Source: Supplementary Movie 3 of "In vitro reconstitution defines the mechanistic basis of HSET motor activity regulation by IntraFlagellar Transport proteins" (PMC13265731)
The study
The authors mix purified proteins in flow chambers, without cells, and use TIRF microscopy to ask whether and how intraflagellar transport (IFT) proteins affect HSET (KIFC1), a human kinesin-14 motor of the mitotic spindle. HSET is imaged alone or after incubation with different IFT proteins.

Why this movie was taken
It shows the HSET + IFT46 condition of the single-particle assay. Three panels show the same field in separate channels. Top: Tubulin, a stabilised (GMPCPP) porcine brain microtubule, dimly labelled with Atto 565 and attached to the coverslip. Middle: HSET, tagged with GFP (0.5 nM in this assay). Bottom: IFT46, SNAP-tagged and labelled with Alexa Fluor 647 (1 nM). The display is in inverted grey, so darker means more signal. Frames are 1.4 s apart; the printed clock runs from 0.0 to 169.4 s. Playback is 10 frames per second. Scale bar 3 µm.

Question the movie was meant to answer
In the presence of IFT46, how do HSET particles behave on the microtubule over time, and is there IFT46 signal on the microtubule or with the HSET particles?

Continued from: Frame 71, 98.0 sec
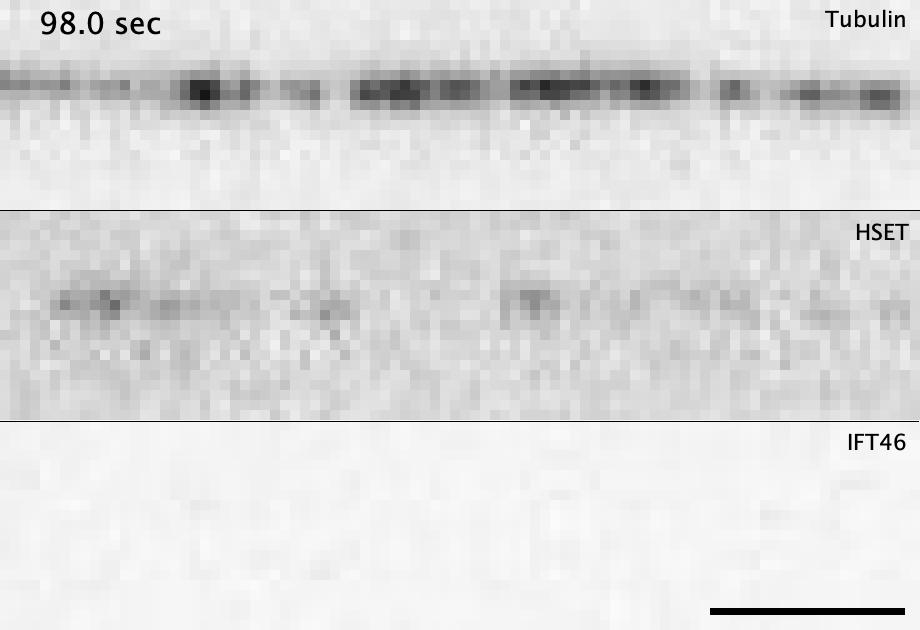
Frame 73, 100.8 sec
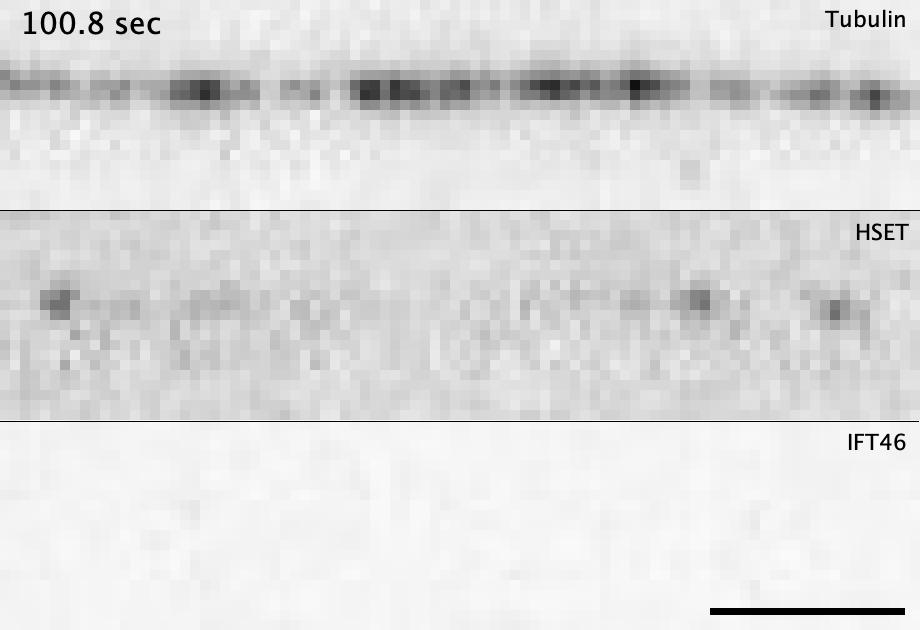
HSET keeps redistributing, emptying the middle of the microtubule while becoming more compact at sites on either side, again without a shared direction. The compact mid-microtubule HSET spot, which had just reappeared, weakens by 99.4 s and is lost in background by 100.8 s, so that return did not mark a lasting hold. The dimer may have unbound, bleached or diffused away.

HSET near the left end is a patch about 1 µm long with a neighbouring spot at 99.4 s. By 100.8 s it is one compact spot at the patch's left edge, with weak signal trailing to its right. Farther right, two faint HSET spots strengthen; if each is one particle, they shift right by about 0.2 and 0.5 µm. Motors moving less during the exposure, or extra dimers joining, could explain the sharpening. The 0.2 µm shift alone cannot separate diffusion from stepping.

IFT46 remains at background at all three compact HSET spots, so these concentrations need no detectable IFT46.

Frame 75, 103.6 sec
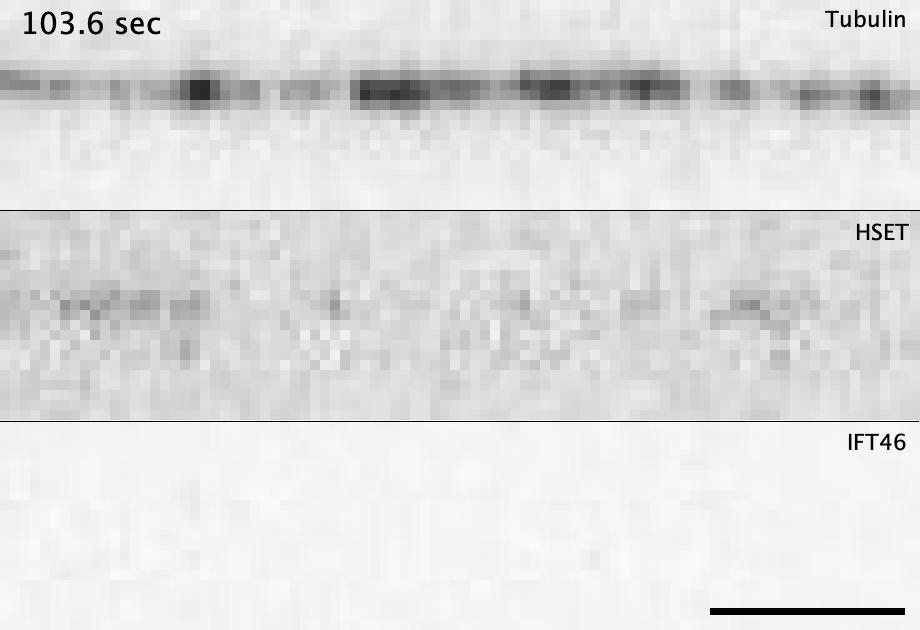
All three compact HSET spots lose their sharpness within two frames, so the compactness at 100.8 s was another passing state and not the start of cluster formation. Near the left end, HSET drops to faint signal by 102.2 s while a modest spot appears about 2 µm to its right. By 103.6 s, HSET forms a weak streak roughly 2.2 µm long across that stretch, probably several dimers or fast diffusion during the exposure.

On the right, the inner HSET spot spreads into a smear by 102.2 s and the outer one shifts about 0.3 µm left, undoing part of its earlier rightward shift. By 103.6 s a single patch, about 1.2 µm long, lies between their former positions. If the same motors met there, they came from opposite sides, again favouring diffusion over shared minus-end stepping. Loss of one motor, or a new landing, remains possible.

IFT46 stays at background throughout, with no detectable signal where HSET spreads or converges.

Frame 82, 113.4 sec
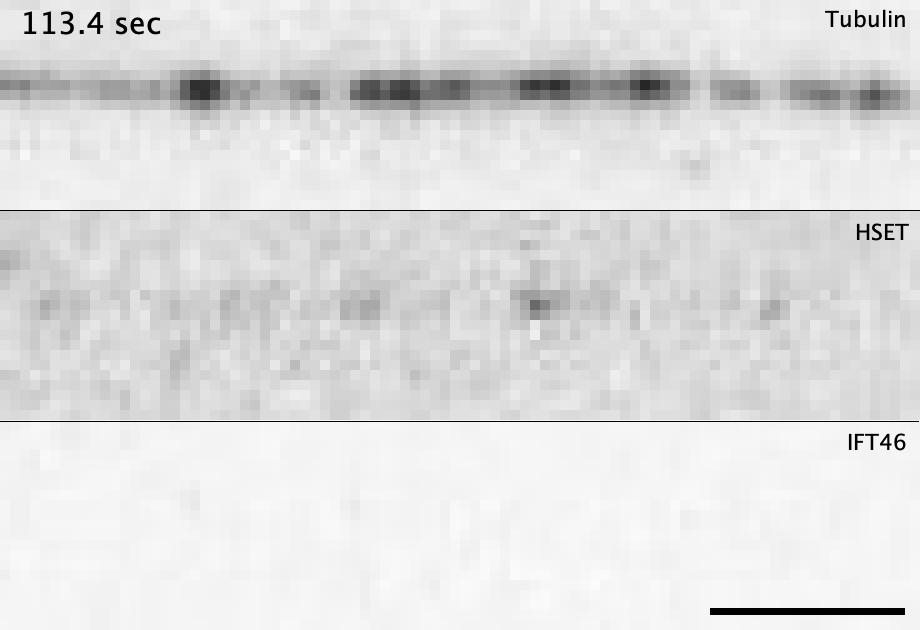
HSET keeps diffusing and exchanging on the lattice, and its strongest concentration has again shifted to a new site within seconds. The right-hand patch gives way by 105.0 s to two spots nearly 2 µm apart, so the convergence did not produce a lasting cluster.

HSET then spreads weakly over about 2.4 µm near mid-microtubule at 109.2 s and forms more compact spots by 110.6 s. If one of these is the same particle throughout, it shifts about 0.4 µm right by 112.0 s and another 1.1 µm by 113.4 s, ending as the strong spot. A second HSET spot, to its left, barely moves and then shifts about 0.9 µm right. That shared direction is not convincing walking: the last displacements need 0.6–0.8 µm/s, far above kinesin-14 stepping, and the far-right HSET spot stays put. Diffusion, or unbinding with new landings, fits better.

IFT46 shows only faint smudges barely above noise at 113.4 s, with no detectable partner on the strong HSET spot.

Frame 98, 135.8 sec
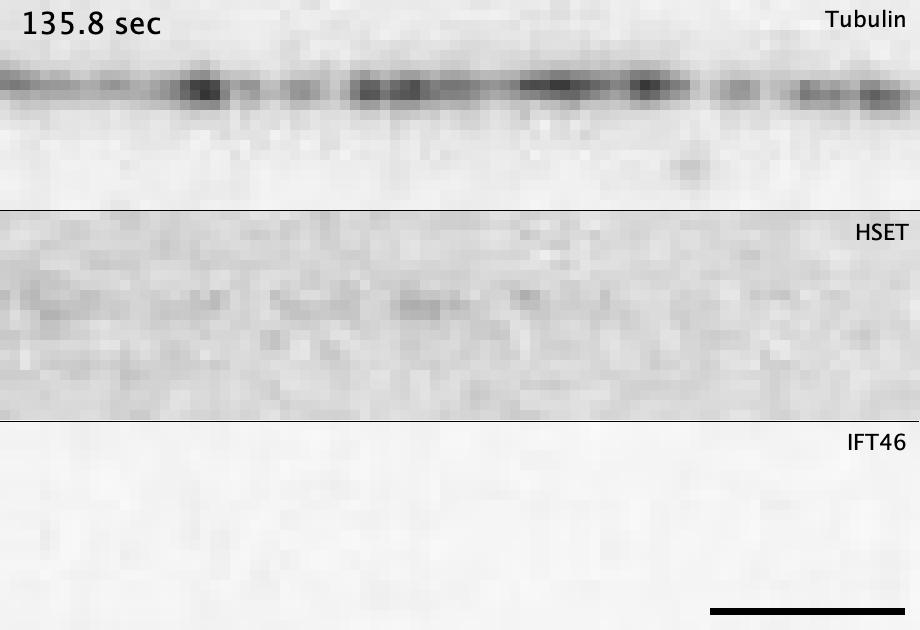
HSET is still diffusing and turning over on the lattice, with some sites holding weak signal while brighter spots come and go. The strong spot just right of the middle has dispersed by 117.6 s, leaving a weak streak and a compact spot about 1.1 µm to its right. Weak HSET signal remains at or close to the old site through the next 10 s, and it sharpens there again at 128.8 s. By 131.6 s HSET forms three separate signals across this region. A dimer may have diffused back or landed, or motors may have exchanged at a site that never fully emptied.

Left of the middle, HSET stays more local: from 116.2 to 126.0 s its signal remains within about 0.3 µm of one position and gradually weakens. That is less wandering than free diffusion would give, so a dimer may be held there, or others may keep replacing it. Near the left end, a strong spot appears at 126.0 s and is still visible nearby at 128.8 s, probably from a landing or several motors overlapping.

By 135.8 s HSET is mostly weak, with a patch near 1 µm long left of centre and little on the right. Unbinding, blur or bleaching could contribute. IFT46 remains at background throughout, so none of this exchange shows detectable IFT46 involvement.

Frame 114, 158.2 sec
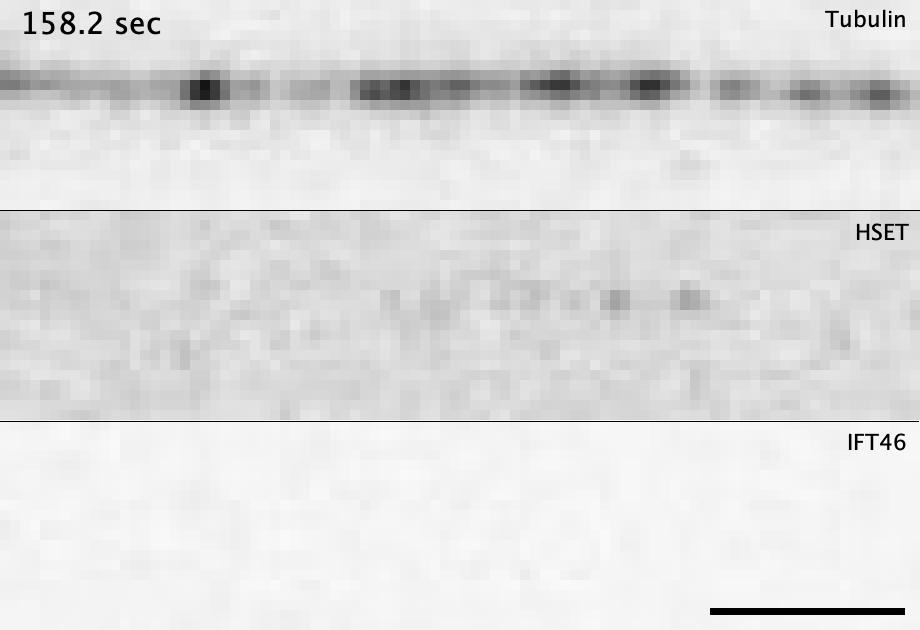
HSET now stays at one place near mid-microtubule for several seconds, longer than free diffusion would normally allow, before it leaves. After the weak signal at 135.8 s, HSET forms a strong spot near the middle by 140.0 s with two weaker ones to its right, so bleaching alone cannot explain that low point. Fresh landings or motors diffusing inward probably restored the signal.

From 144.2 to 152.6 s the main HSET spot keeps within about 0.3 µm, although a dimer diffusing freely at published rates would typically move 0.4 µm in a single frame (PMC6037785). A motor may be held there, perhaps by its heads as well as its tail or by a lattice irregularity, or successive dimers may occupy the same site. Weaker neighbours still come and go beside it, so this is not simply a frozen group. The hold shows no progress toward either end.

At 154.0 s the signal is a close pair. A spot then appears progressively farther right, about 1.2 µm away by 156.8 s, needing roughly 0.4–0.5 µm/s if it is one motor, which fits diffusion better than stepping. By 158.2 s two spots sit about 1.1 µm apart; the right-hand one lies where weak HSET had appeared repeatedly since 140.0 s, so it need not have come from the middle. IFT46 remains at background throughout, even during the longer occupancy.

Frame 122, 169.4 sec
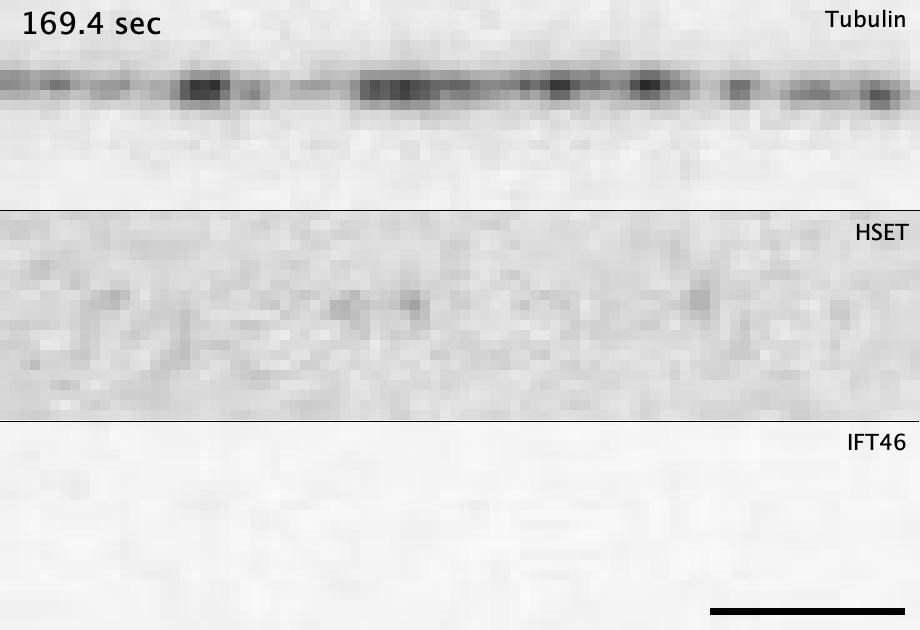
HSET is still exchanging on the lattice as the movie ends, with brief holds at a few places. By 162.4 s one strong patch lies about 0.6 µm left of where the inner right-hand motor was, and by 163.8 s HSET is only weak there. A strong HSET spot then appears about 1.7 µm to the right at 165.2 s. One motor would need roughly 0.6 µm/s to get there, so diffusion or a new landing fits better than stepping. Weak HSET had also been at that site at 158.2–159.6 s. From 165.2 to 169.4 s HSET stays within about 0.3 µm of it, as a motor held there, or replaced there, would. Left of the middle, two HSET spots about 1 µm apart stand out at 169.4 s, while a weak mid-microtubule signal disappears.

IFT46 remains at background. Apart from its brief visit from 67.2 to 77.0 s, no IFT46 particle appeared on the lattice, so HSET's motion gives no sign of being turned into sustained directed walking. Undetected or unlabelled IFT46 could still bind, and a subtle effect would need many particles compared with HSET alone.

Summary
HSET, a kinesin-14, binds along a stabilised microtubule and moves on it mostly by apparent diffusion. In other work single HSET dimers diffuse on the lattice, and processive minus-end movement, at about 0.15 µm/s, needs several motors together (PMC6037785). The tubulin pattern stays fixed throughout, so the lattice is not carrying the motors. HSET occupies several sites at 0.0 s, then exchanges positions within single frames. Signals reverse (9.8–11.2, 26.6–30.8 and 93.8–98.0 s). Strong concentrations, as at 12.6, 43.4 and 113.4 s, disperse or shift within seconds, including the strongest at 93.8 s. HSET also lingers: the main spot near the middle stays within about 0.3 µm from 144.2 to 152.6 s, and a few fixed sites keep weak signal for much of the movie. Some weakened sites are refilled, as near the left end between 54.6 and 60.2 s, so motors probably land or diffuse in. One IFT46 particle travels along the microtubule from 67.2 to 77.0 s. HSET signal on the lattice falls to about a third by the end, probably partly through bleaching.

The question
The movie answers this partly. With IFT46 in the chamber, HSET particles shuttle, spread and exchange without sustained movement in one direction; averaged over the whole movie, displacements from frame to frame show no detectable left or right bias. The companion HSET-alone movie likewise shows a particle wandering back and forth. In the HSET + IFT52/70 movie, IFT-carrying particles instead run one way for several micrometres, at about 0.08 µm/s in an example run, and the same averaging detects their bias. Unbinding and rebinding could explain some jumps here, because dense spots and 1.4 s sampling prevent secure tracking. IFT46 is clearly seen only once. Faint HSET signal lies within about 0.4 µm of it, but no more closely than chance allows, and strong HSET spots lack an IFT46 particle, even at 93.8 s. This gives no sign of IFT46 activating HSET, but one microtubule cannot exclude a subtle or rare effect, and unlabelled IFT46 would be invisible.

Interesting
1. IFT46 travels about 1.7 µm left in 9.8 s, almost always in one direction, then vanishes in one frame. It may ride a dim HSET motor that is stepping or diffusing; its mean speed of 0.17 µm/s fits either. The study's supplement reports no binding of IFT46 alone, which argues against the lattice as its partner. My confidence is low, from one event. More events, with faster simultaneous two-channel acquisition, would separate these.

2. HSET signal persists at a few fixed sites, notably near the left end, at the tubulin-rich spot and at two places near the middle. Lattice defects or tight binding could hold motors there, or fluorescent contaminants could contribute. Tubulin bleed-through is unlikely to explain all of them, because an equally bright tubulin stretch lacks such a signal. I am fairly confident in the persistence, not its cause. The tubulin-rich spot also shows a faint, constant signal in the IFT46 channel, so a multicoloured contaminant is plausible there. Imaging before adding HSET, or washing HSET out, would test this.

3. HSET concentrations do not last as stable, walking groups (23.8–26.6, 93.8–96.6 and 103.6–105.0 s). Single dimers may attract each other too weakly to form a processive cluster at this concentration. I am moderately sure that most crowding is transient, but not of particle identities. Sparse two-colour HSET, brightness calibration by bleaching steps and a concentration series would test this.

